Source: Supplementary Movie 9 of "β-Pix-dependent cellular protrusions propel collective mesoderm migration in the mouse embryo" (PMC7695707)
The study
The authors image living mouse embryos at about E7.5, when new mesoderm cells leave the primitive streak and spread as "wings" between two epithelia, the epiblast and the visceral endoderm. They ask what β-Pix (Arhgef7), an activator of the small GTPases Rac1 and Cdc42, does in these cells.

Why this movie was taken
It shows the mesodermal wing of a mutant embryo lacking β-Pix in the epiblast and all cells derived from it (Sox2-Cre deletion), for comparison with films of wild-type embryos. Green is membrane-GFP, which outlines mesoderm and epiblast cells. Related figure panels also carry Hex-GFP, a visceral endoderm marker found mostly on the anterior side; whether the brightly filled cells here are Hex-GFP cells is not stated. Single panel: sagittal confocal sections projected over a total thickness of 6 µm, stated as every 5 min for 2 h. The file has more distinct frames than that implies, so time per frame is uncertain. No clock or scale bar is visible in the frames checked.

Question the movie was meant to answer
Without β-Pix, how are mesodermal wing cells arranged relative to each other and to the adjacent epithelia?

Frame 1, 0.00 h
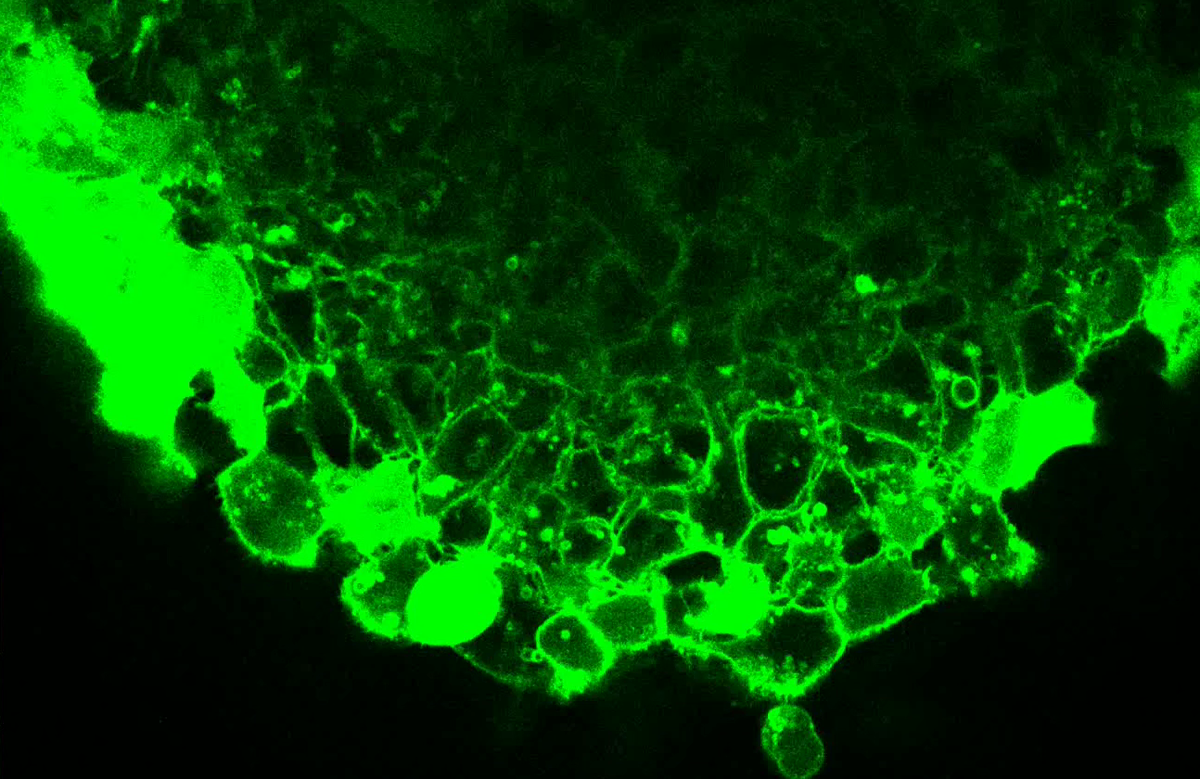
At this stage, epiblast cells that have undergone EMT at the primitive streak crawl out as mesodermal wings in the narrow space between the epiblast and the outer visceral endoderm. Wild-type mesoderm migrates using actin-rich protrusions while making and releasing contacts with its neighbours and the basement membrane. β-Pix activates Rac1 and Cdc42, which organize those protrusions and cell polarity. Here the epiblast and its descendants lack it, while the visceral endoderm should largely retain it, so the movie tests whether wing cells can still arrange themselves between the two epithelia.

At the start, the wing cells form a crowded, uneven population. Membrane-GFP outlines large rounded or polygonal cells beside narrow, stretched ones, with thin membrane processes threading between them and many small vesicles or blebs, probably shed membrane or debris. Neighbours abut closely in places, and no clean boundary separates mesoderm from either epithelium. The outermost cells bulge outward with a finely fringed free surface, suggesting microvilli. Several are filled with GFP; they could be Hex-GFP endoderm, but this frame cannot settle that. The dim interior is probably epiblast, poorly resolved at this depth. One still frame cannot show whether any cell is migrating, or whether this disorder comes from losing β-Pix.

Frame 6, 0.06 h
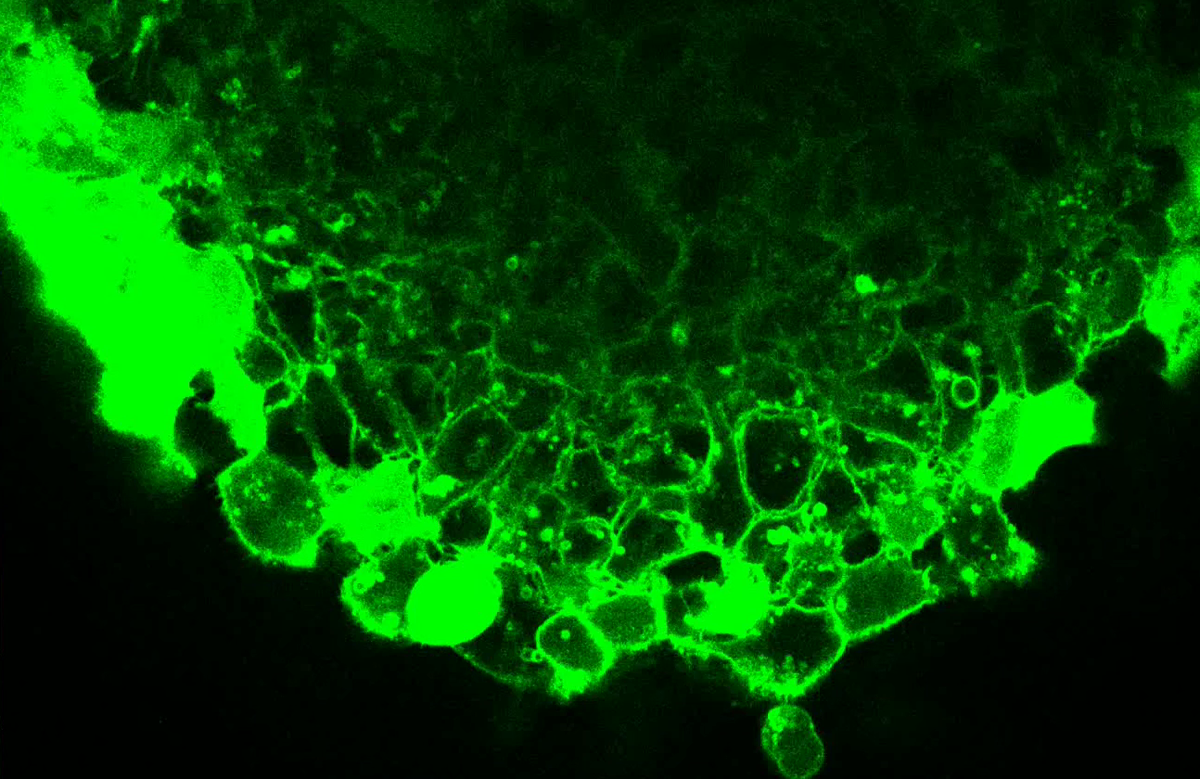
The wing cells did not visibly move, change shape or exchange neighbours over this interval. The rounded cells, the thin processes between them and even the small vesicles keep their places and outlines. This does not show that cells lacking β-Pix have stalled. The labelled interval is only about three minutes, and the images are so alike that they may be one time point held over several frames. Mesoderm cells elsewhere usually need several minutes to shift noticeably, so migration and protrusion turnover remain untested.

The arrangement itself does show something about contact. One large rounded wing cell has a double membrane outline along much of its edge, probably its own membrane lying beside those of its neighbours with a narrow gap between. Other neighbours share what looks like a single line, so they are probably pressed more tightly together. Close packing here therefore need not mean uniform adhesion, though rounding before division could also explain that cell.

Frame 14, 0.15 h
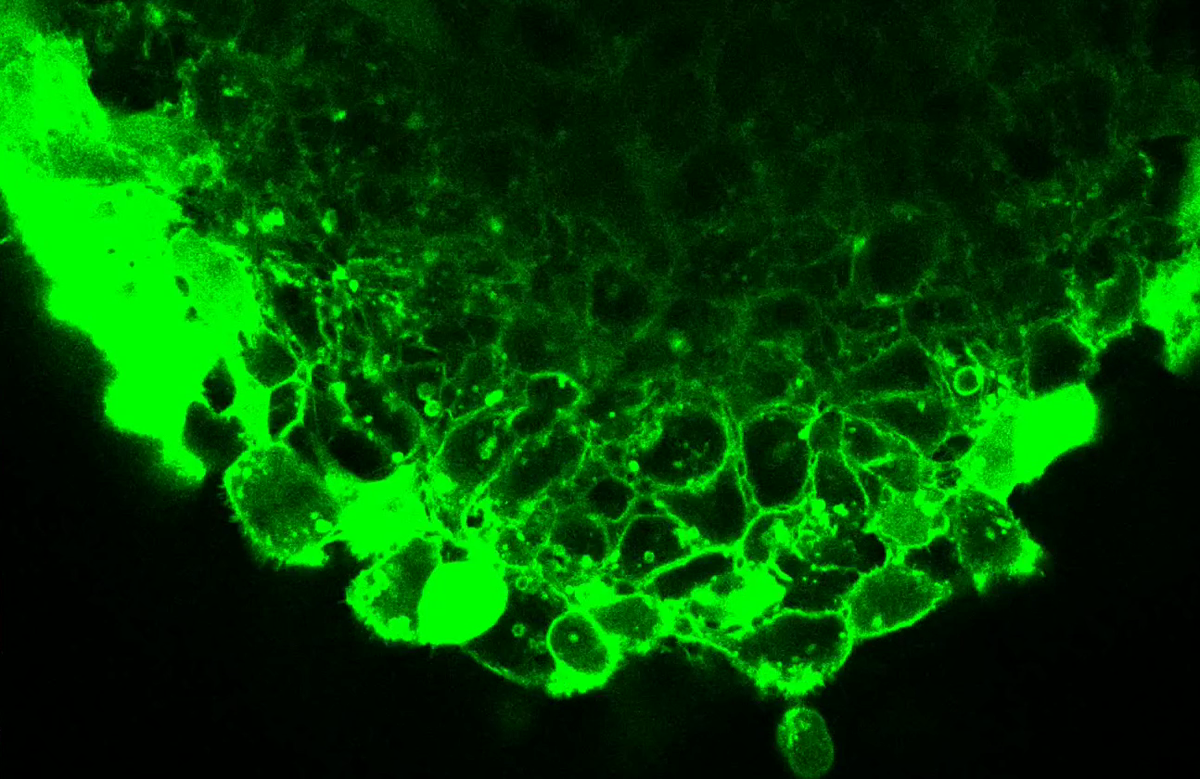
The wing cells remodel their borders and protrusions in this interval, while the outer cells largely keep their places and neighbours. Nearly all the change comes in a single step, followed by identical images, so this is probably one acquisition interval, which supports the earlier suspicion of held frames. Beneath one GFP-filled outer cell, narrow stretched profiles give way to a larger rounded one, and the filled cell's inner edge now curves closely around it. If that outer cell is endoderm, mesoderm is pressed directly against it here.

Thin processes and vesicles also change among the deeper cells, so loss of β-Pix has probably not frozen their membranes. Directed migration is not evident, though, and a small focus shift could bring different profiles into view, so I would not call this neighbour exchange. The double-outlined wing cell is narrower but still has paired membranes along its side, which favours a persistent gap and gives no support to rounding for division.

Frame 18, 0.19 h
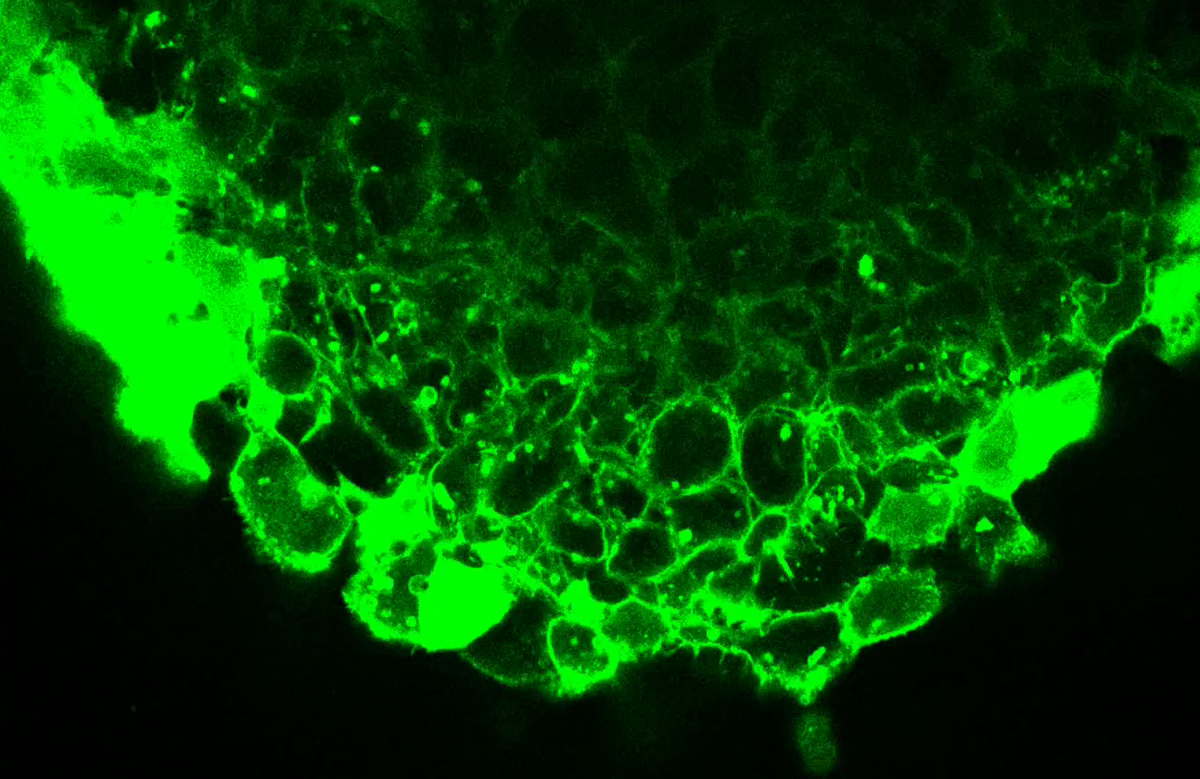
The wing cells keep reshaping and the outer cells keep their order, so without β-Pix the tissue is still deforming locally but shows no shared direction of movement. Next to the large filled region, an angular cell profile has become nearly circular. The fringed outer cell beside it is longer, and its broad contact with the filled neighbour has shrunk to a narrow one, with a notch between them. Those two cells have probably partly released contact.

Deeper in, thin finger-like processes radiate from a membrane junction between wing cells into a dark area. They look like filopodia, or retraction fibres left by a withdrawing edge, so thin protrusions appear possible without β-Pix. The isolated cell below has dimmed, which suggests a focus shift that could account for some new profiles.

The dark area against the filled cell's inner edge is now angular and only partly outlined. It may be a space, so my earlier reading of mesoderm pressed there is less secure.

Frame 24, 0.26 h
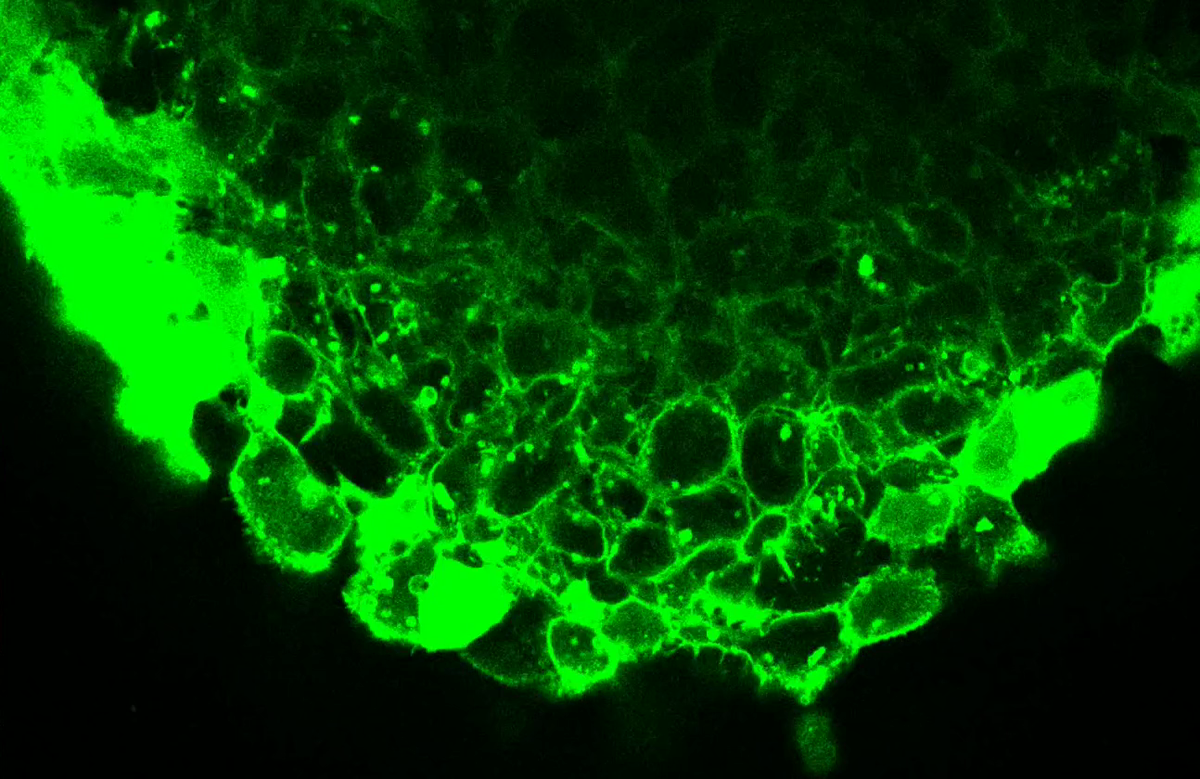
The wing cells show no visible change over this interval. Even the finest finger-like processes and the small dots beyond their tips keep the same shape and position. In other migrating cells, filopodia usually extend or retract within a minute or two, so this is most likely one acquisition repeated rather than protrusions frozen by loss of β-Pix.

The arrangement does add a point about the finger-like processes. They enter the dark area from at least two sides, from the membrane junction and from a cluster of short, stubby processes above it, and no membrane line separates the two groups. Fringed outer cells form much of the remaining border, so the dark area lies at the outer layer rather than deep in the wing. Its interior carries a faint signal much like that of nearby cell interiors and well above the surrounding medium. A weakly labelled outer cell overlain by its neighbours' processes is therefore at least as likely as a fluid- or matrix-filled gap. Either way, processes meet it here while other wing cells nearby are tightly packed, so contact is uneven within the mutant wing.

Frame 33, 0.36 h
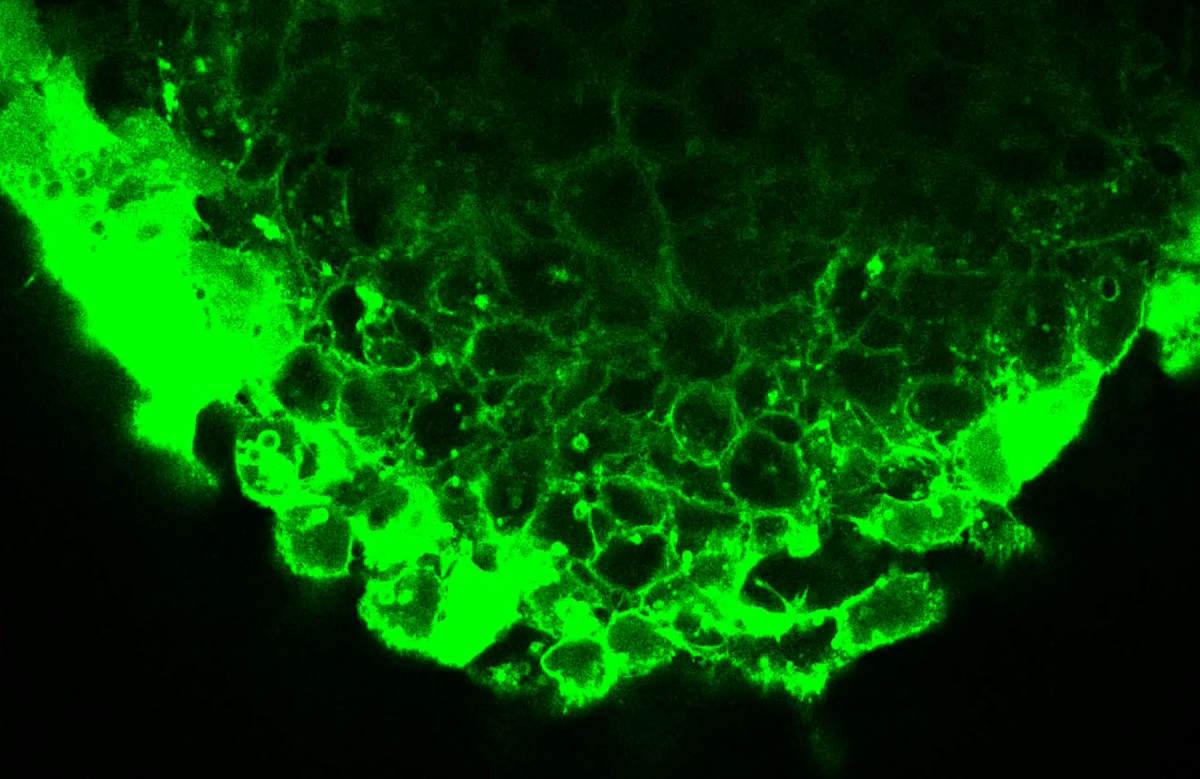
The outer layer is remodelling most strongly. The long fringed cell beside the large filled region narrows at a waist into two lobes, then gives two rounded bodies with a membrane border between them. Division could do this, but no mitotic rounding was seen beforehand, so two overlapping cells sliding apart, or a focus shift, is at least as likely. The upper body contains ring-like vesicles. Visceral endoderm is known for large endocytic vacuoles and apical microvilli, so an endoderm identity fits, although epiblast-derived definitive endoderm could look similar.

Inward of these cells, the angular dark area first widens and is then largely filled by GFP-rich profiles, so any space there was short-lived or left the focal plane.

Farther along the wing, the dark area with finger-like processes reaches toward the outside through a slot between two fringed outer cells, more open in the first of two acquisitions than in the second, and only a few processes remain. Its interior still carries about as much signal as nearby cell interiors. It is therefore probably a break in the labelled outer layer, either a pocket or a weakly labelled outer cell, rather than a space separating mesoderm from endoderm. The processes change within minutes, so they probably turn over without β-Pix. The wing and outer layer shift relative to each other by only about a tenth of a cell diameter.

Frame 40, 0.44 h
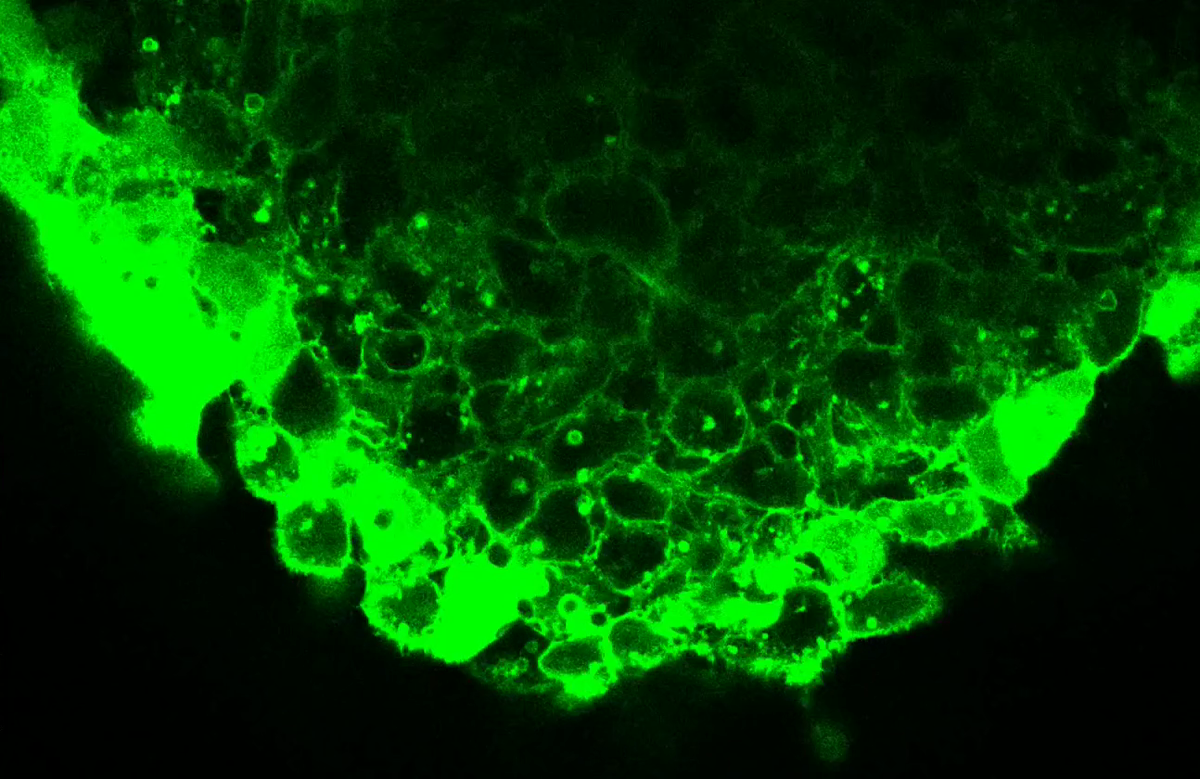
The outer part of the wing repacks, and the dark opening at the outer layer largely disappears from this section. A bright rounded cell and folded, GFP-rich membrane now occupy its place. The dark, rounded compartment just outward is not a remnant of it; it is the fringed outer cell that lay beneath the opening from the start, now with a rounder interior. Neighbouring cells may have bulged in to close the opening. However, the whole change comes in one step after identical images, and the deep, dim epithelial profiles change too, so a focus shift could have brought in cells lying above or below it. That makes a local break in the outer layer likelier than a continuous mesoderm-free space.

Inward of it, a large round wing cell is replaced by a flatter, angular profile wedged among its neighbours, whereas the adjacent round cell keeps its shape and place. Shape change is therefore uneven between neighbours, with still no shared direction of movement. The vesicle-rich outer cell shows fewer ring-like vesicles, but the outer cells keep their order, so the disorder is changing mainly inside the wing.

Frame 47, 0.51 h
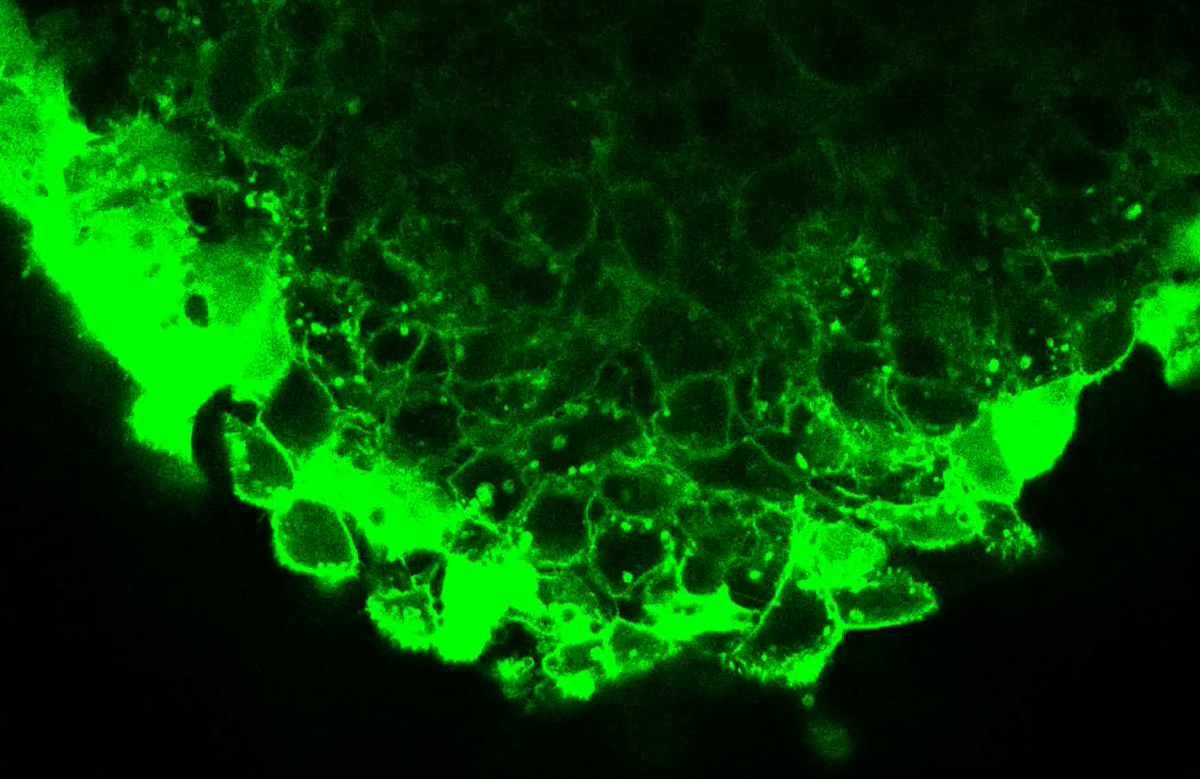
The wing cells and the deeper, probably epiblast, tissue shift together by about a tenth of a cell diameter toward the flank with the large filled region, while the outer cells stay put. A small focus or embryo shift could contribute, and because the deeper tissue moves as well this is not migration by the wing alone. Tight contact still sits beside loose contact. Deeper in, a round wing cell becomes polygonal with straighter shared borders, as if pressed by its neighbours. Near the outer layer, the GFP-rich material resolves into a flattened, filled body whose scalloped inner edge fits around rounded wing cells. If it is endoderm, mesoderm is packed directly against it here.

Elsewhere contact loosens: a dark cleft opens between a fringed outer cell and its filled neighbour, crossed by fine processes that are probably remnants of the old contact or retraction fibres.

The fringed outer cell beneath the former opening is now larger and angular, almost fully enclosed by membrane. A large deep outline gives way to narrower ones, so a focus shift probably contributes, and I cannot assign all these changes to cell movement.

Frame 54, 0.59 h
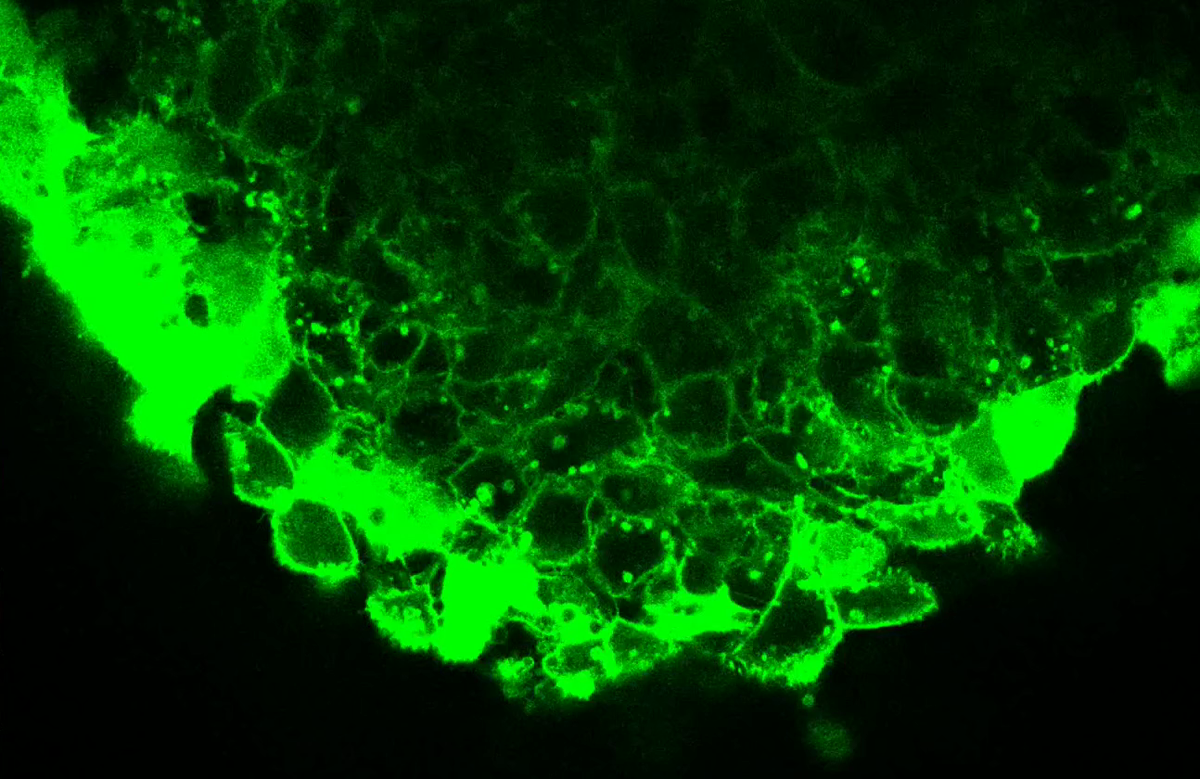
The wing cells did not visibly move or reshape over this interval. Even the finest membrane processes and small vesicles are unchanged, so this is almost certainly one acquisition held again and says nothing about whether loss of β-Pix stalls the cells.

The arrangement does show that the mutant wing mixes cell shapes and contacts within a few cell diameters. Inward of the fringed outer cells, a wing cell tapers to points between a polygonal neighbour and a group of smaller, vesicle-rich profiles. Its tapered end meets a narrow dark slit, lined by thin curved membranes that probably belong to flattened processes of overlapping cells. Nearby, two deeper cells are separated by paired, parallel membranes, whereas the polygonal cell shares what look like single borders. Tapering could reflect either crawling or squeezing by neighbours, and without movement I cannot tell which.

